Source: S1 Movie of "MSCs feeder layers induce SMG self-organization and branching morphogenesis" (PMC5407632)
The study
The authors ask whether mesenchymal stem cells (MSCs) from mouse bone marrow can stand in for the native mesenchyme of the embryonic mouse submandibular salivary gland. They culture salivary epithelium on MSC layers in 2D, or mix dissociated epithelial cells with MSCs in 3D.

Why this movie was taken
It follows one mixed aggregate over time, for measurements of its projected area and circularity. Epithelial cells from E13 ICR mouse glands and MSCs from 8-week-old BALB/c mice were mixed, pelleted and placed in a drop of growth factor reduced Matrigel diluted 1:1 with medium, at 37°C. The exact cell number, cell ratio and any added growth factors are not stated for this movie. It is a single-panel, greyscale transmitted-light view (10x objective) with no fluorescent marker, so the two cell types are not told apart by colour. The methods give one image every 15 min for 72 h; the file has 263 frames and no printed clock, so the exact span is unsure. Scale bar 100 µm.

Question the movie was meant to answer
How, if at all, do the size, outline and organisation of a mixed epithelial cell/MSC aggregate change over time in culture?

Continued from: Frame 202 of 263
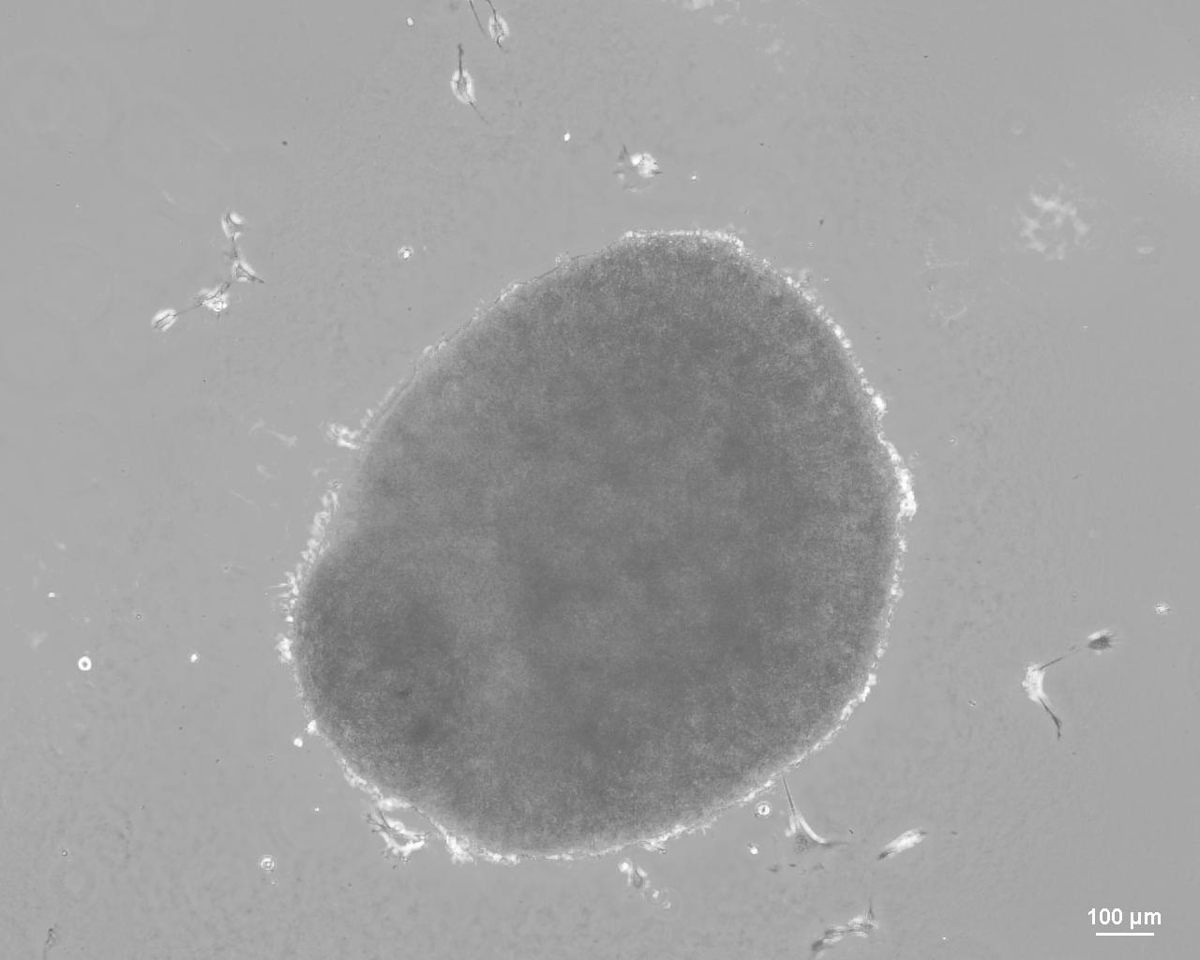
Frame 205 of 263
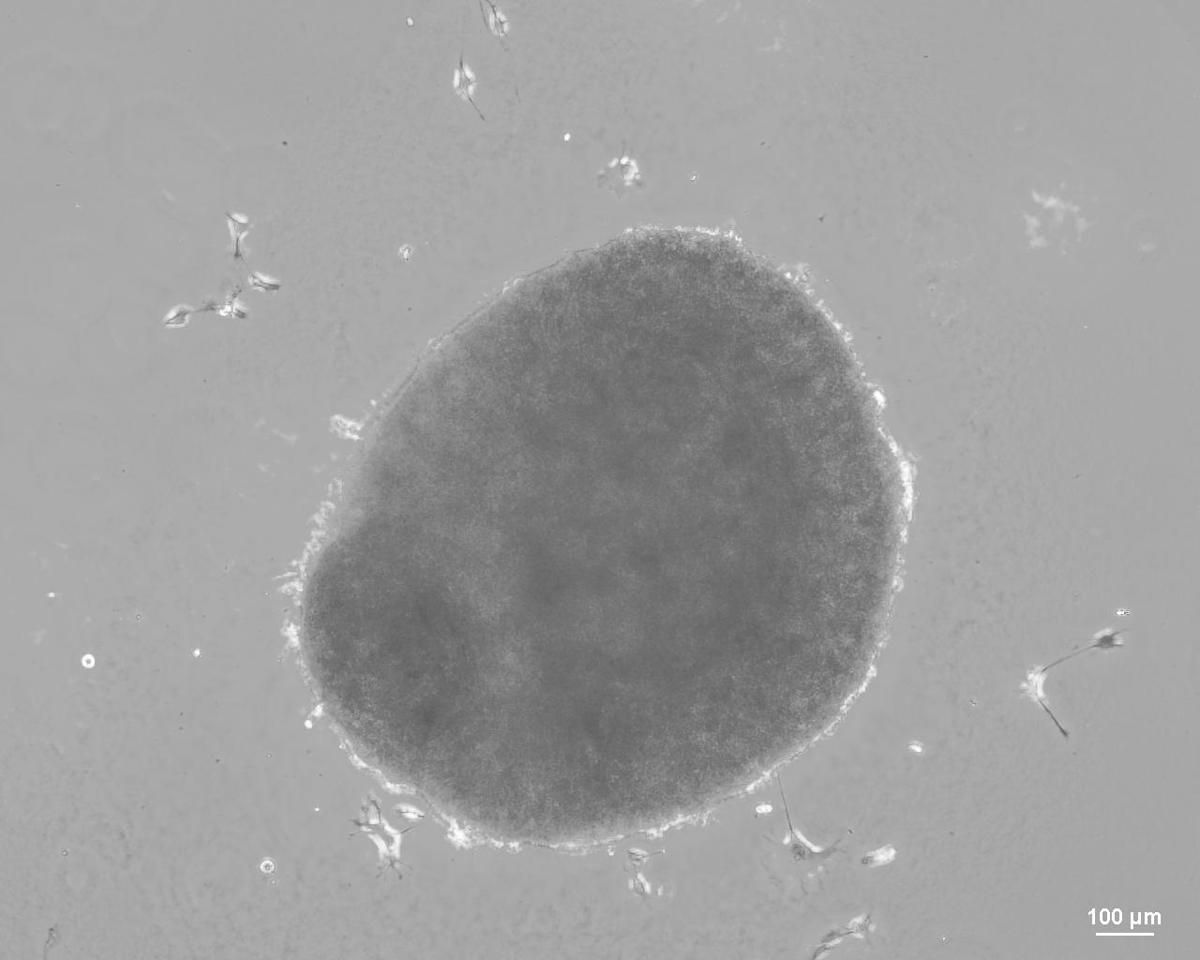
The aggregate is displaced almost as one body, abruptly, rather than contracting. It drifts slowly toward its lobe side for about 30 min (nominal), then in the last interval the whole mass jumps about 25 µm away from its lower left. The lobe's outer edge and lower margin move in by 15-20 µm, the right edge and apex move outward by the same amount, and the projected area hardly changes. Loose cells beyond the lobe follow less with distance while free cells farther off stay still, so the nearby gel is strained and the stage has not moved. Sudden release of lower-left attachments could do this. The whole tissue also darkens in the same step, so a disturbance of the culture cannot be excluded. No buds appear.

Left behind by that margin, a branched cell spreads its arms into the gel beside a second body, consistent with mesenchymal-like exit. On the lower right, a round cell near the edge becomes two adjoining bodies, plausibly by division, and a detached spindle cell shortens and moves about 40 µm back. A small body nears the tip of the linked pair, perhaps pulled by its traction. The upper-left group moves slightly inward as four bodies.

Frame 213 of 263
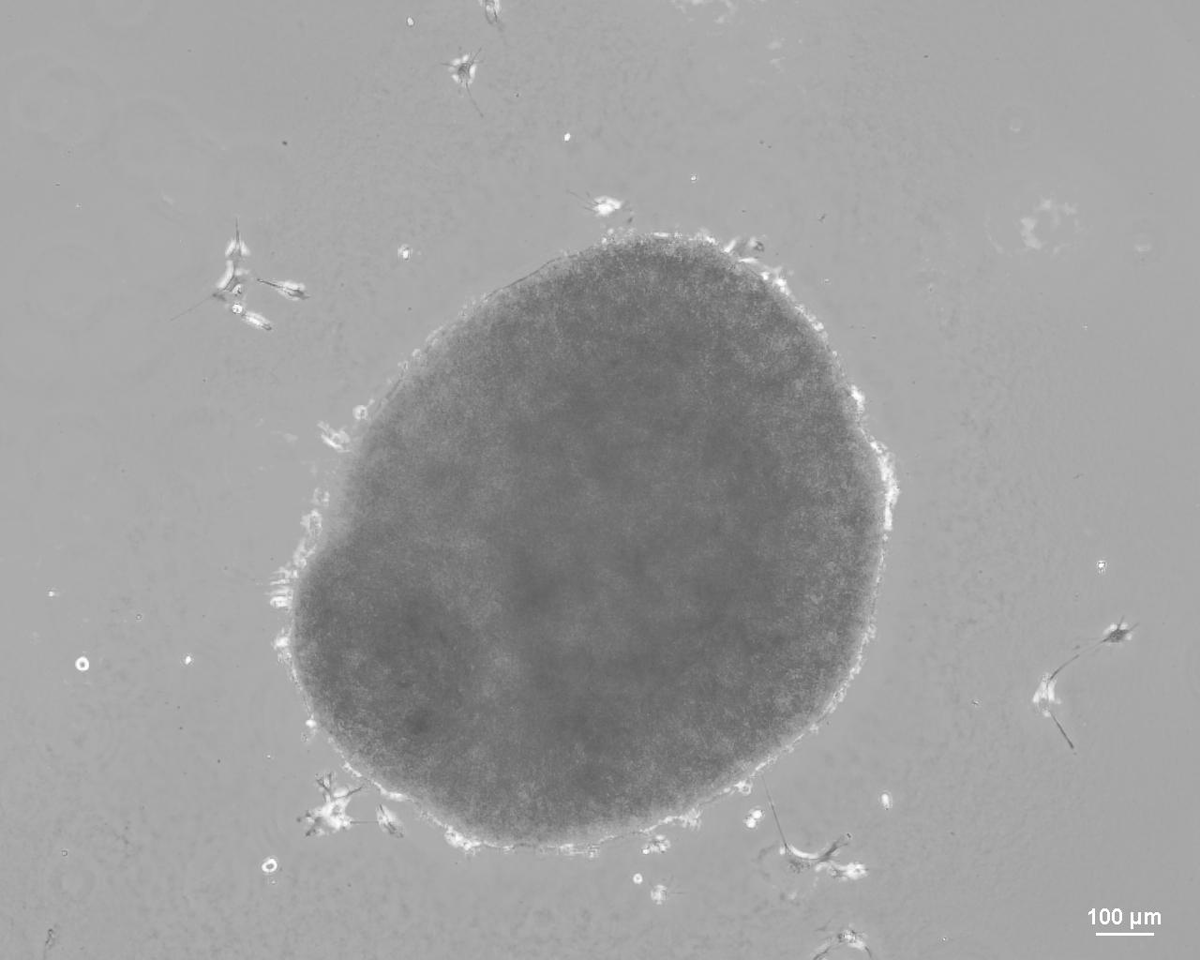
The aggregate is mostly sliding through its gel while shrinking a little. Over about 2 h (nominal), the right edge draws in steadily by about 30 µm and the apex by about 10 µm, but the lobe's outer edge moves outward by about 15 µm. The upper-left flank and two loose bodies beyond the lobe shift the same way, while debris elsewhere stays put. This undoes much of the previous jump, as if the gel and its attachments were pulling the mass back toward its lobe side. Uneven attachment and matrix traction could shift the mass this way. No buds appear.

Single cells keep moving both ways. A spindle-like cell lifts from the upper-right shoulder late on, while the free cell beyond the apex travels about 60 µm back toward the mass, and the detached lower-right cell returns to touch its tethered neighbour. The upper-left group draws together, and the branched cell below the lobe shifts about 90 µm along the margin. The small body near the linked pair moves away, which weakens the idea that the pair was pulling it.

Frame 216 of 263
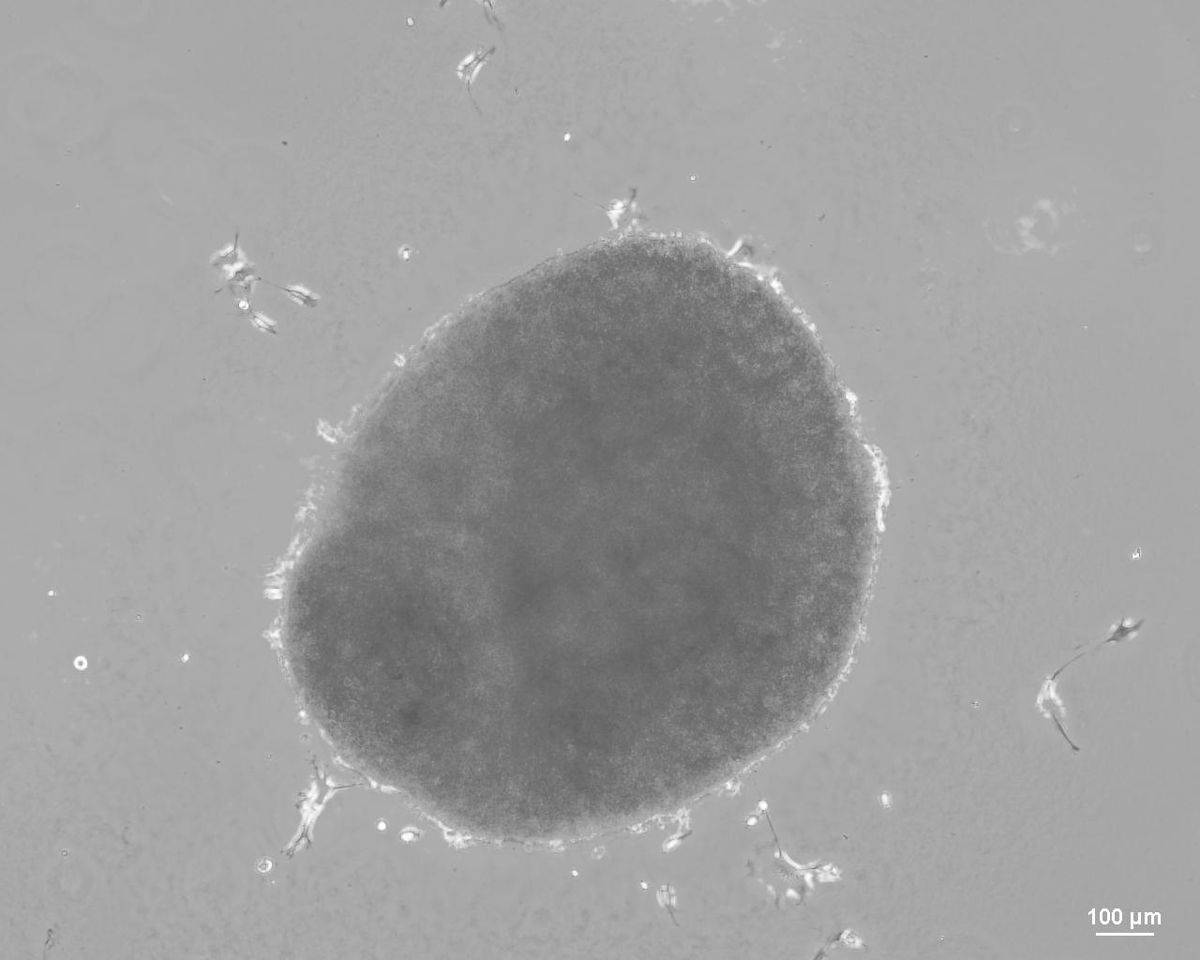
The aggregate keeps sliding toward its lobe side while narrowing slightly. Over about 45 min (nominal) the right edge draws in by about 15 µm and the lower margin by about 10 µm, while the lobe's outer edge advances about 10 µm. The dark patch inside the lobe shifts by a similar amount, so the mass is moving as one body rather than growing out of the lobe, probably because contraction is unevenly anchored in the gel. No buds appear.

Cells at the border reshape faster. Below the lobe, the branched cell draws its arms into a spindle over 100 µm long that points into the gel but keeps a thin link to the margin. Beside it, the spindle-shaped second body is replaced in one interval by two unequal rounded bodies; division is possible, but so is rounding beside a newly detached cell. The free cell at the apex nearly touches the mass.

The small body beyond the linked pair continues steadily outward at about 80 µm/h, suggesting active migration, perhaps by a different, amoeboid cell type.

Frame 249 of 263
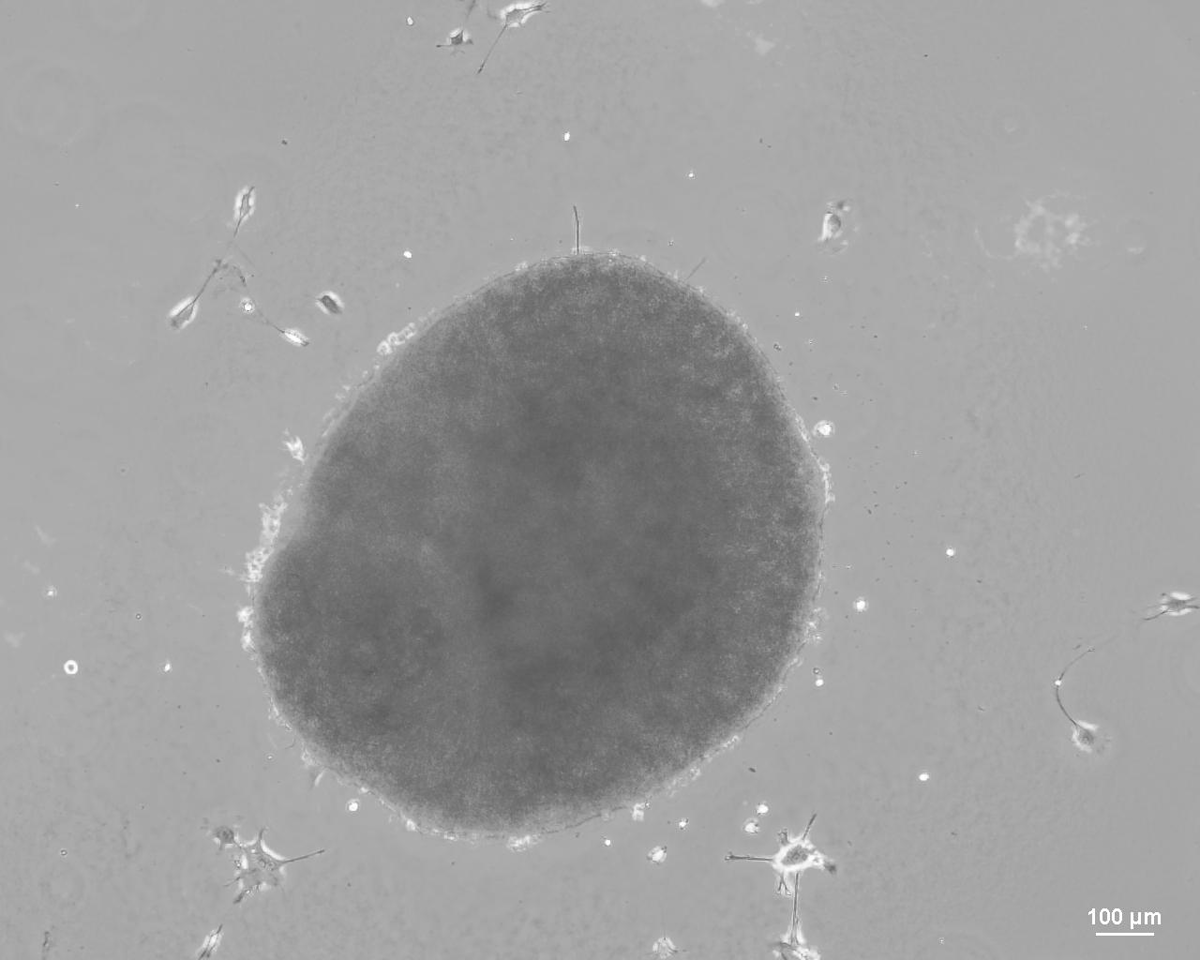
The aggregate continues both to slide toward its lobe side and to shrink, and both slow down. Over about 8 h (nominal) the right edge draws in by about 85 µm while the lobe's outer edge advances about 45 µm, mostly in the first half. The mass therefore narrows by only about 40 µm. Two loose bodies beyond the lobe shift outward, the nearer one farther, while other debris stays put, suggesting that the lobe is pushing and compressing the gel. The bright right border thins and smooths, leaving a few rounded cells just outside it. No buds or lumens appear.

Cells continue to scatter. The upper-right shoulder cell is now isolated, and the cell below the lobe loses its link to the margin and becomes star-shaped. The linked pair on the right separates by roughly 100 µm, apparently still joined by a thin, curved strand. In contrast, the free cell at the apex reaches the margin and can no longer be distinguished, probably rejoining it; a new thin process of about 75 µm later extends nearby. This mixed exit and return fits mesenchymal-like motility.

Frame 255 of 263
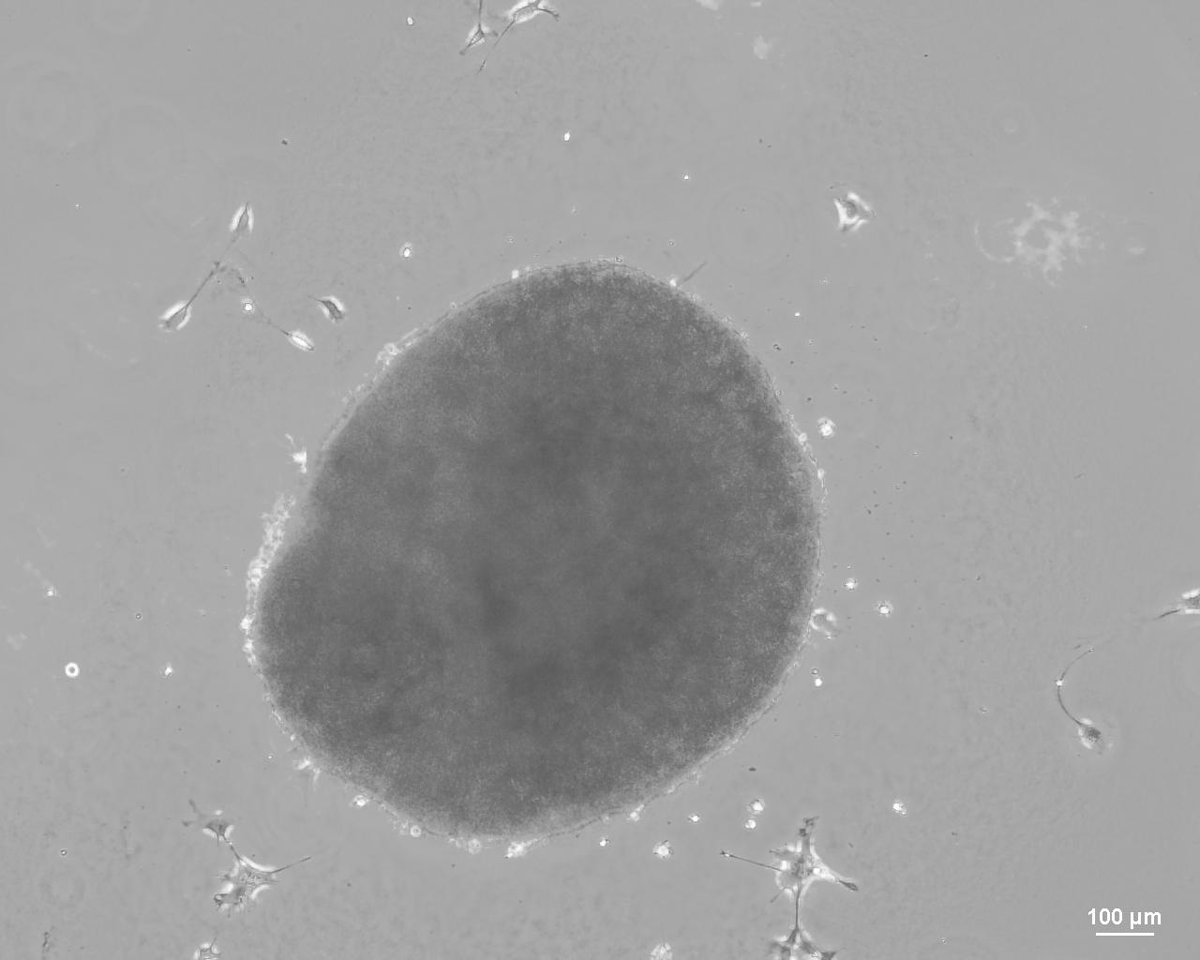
The aggregate still contracts slowly, but it no longer slides toward its lobe side. Over about 1.5 h (nominal) the apex draws in by about 12-15 µm and the right edge by less than 10 µm, while the lobe's outer edge and the lower margin hold or move a few micrometres outward, so the centre shifts slightly away from the apex. Cortical tension is probably now working against dense packing and a stable hold on the gel, though the interval is short. The shallow upper notch persists, and no buds or lumens appear.

The roughly 75 µm apical process vanishes as the border there recedes. It probably collapsed or retracted, whereas a shorter neighbouring spike persists. The upper-right shoulder cell spreads into several points and shifts about 40-50 µm outward, and the lower-right star-shaped cell extends a new arm. The cell below the lobe separates into two bodies joined by a thin link; a second body was already beside it, so this need not be division.

A small body outside the right edge travels inward at about 170 µm/h, passes a stationary body, which spreads as it arrives, and continues toward the apex side. This supports a faster, possibly amoeboid population.

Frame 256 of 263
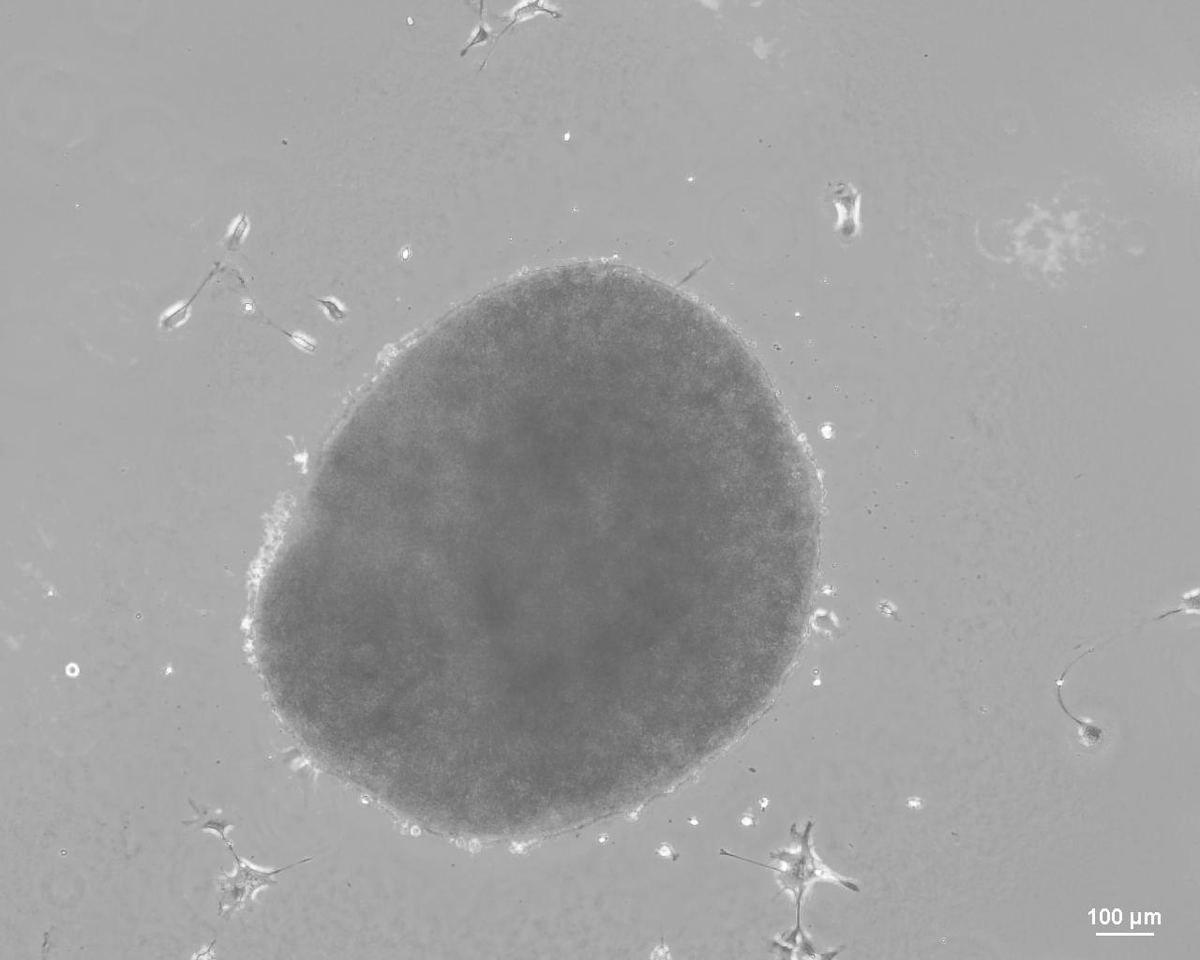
The aggregate holds its size and shape over this single interval (nominally 15 min). Its margins, the shallow upper notch and the short apical spike stay within a few micrometres, which fits slow contraction against dense packing but is too brief to show it. The interior texture softens slightly across the whole mass at once, so a small focus shift is likelier than reorganisation. No buds or lumens appear.

Single cells in the gel still remodel quickly. The upper-right shoulder cell changes from a compact, several-pointed form to an elongated one nearly 100 µm long, probably by withdrawing side protrusions and polarising along one axis of the matrix. In the upper-left group, the cell at the top shifts about 15 µm toward its neighbours, while the star-shaped cells below the mass barely change.

A small body beyond the lower right margin moves about 30 µm outward, and another near the right edge apparently shifts about 40 µm inward. Both are compatible with the faster, possibly amoeboid population, although identity across one step is uncertain.

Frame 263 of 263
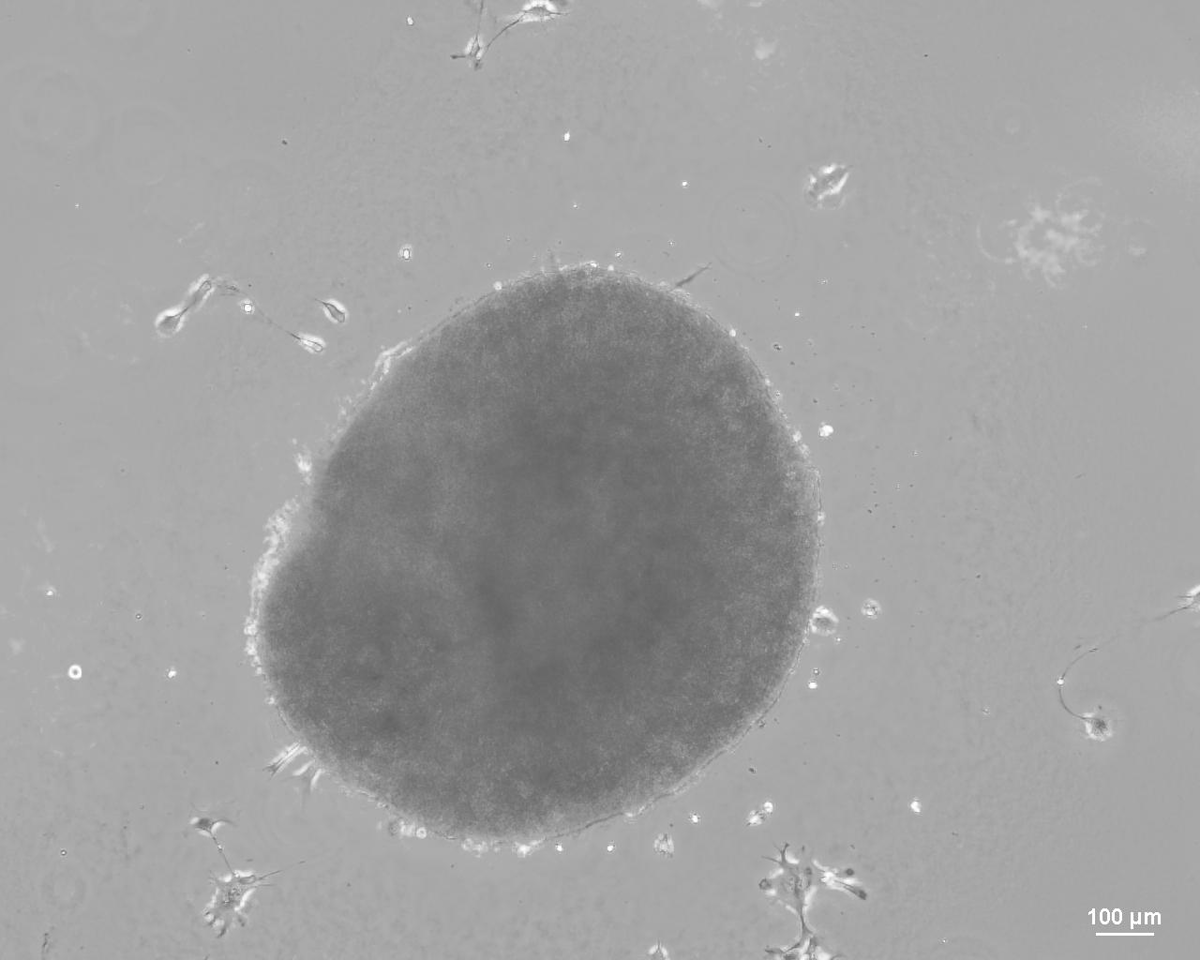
The aggregate ends the movie as one compact, rounded mass about 1 mm across, and it is still contracting slowly. Over about 1.75 h (nominal) the apex draws in by about 10 µm and the other margins barely move, the lower one slightly outward. The projected area falls by just under 1% per hour, much as it has over the preceding hours, so contractile tension still slightly exceeds the resistance of dense packing and the gel, and no steady state is shown. The shallow upper notch remains, and no buds or lumens are visible. The mixture has cohered and smoothed its outline, but whether the two cell types sorted inside cannot be resolved.

Its border remains active. On the lobe's lower flank, a small tuft grows into a fan of spindle-like processes reaching tens of micrometres into the gel, suggesting renewed mesenchymal-like protrusion. The upper-right shoulder cell collapses abruptly from its elongated form into a compact one, then lengthens slightly. In the upper-left group, the top cell travels about 100 µm to contact its neighbour. The lower-right star-shaped cell loses its long thin arm, and one branch now looks like a separate spindle-shaped body, perhaps a second cell.

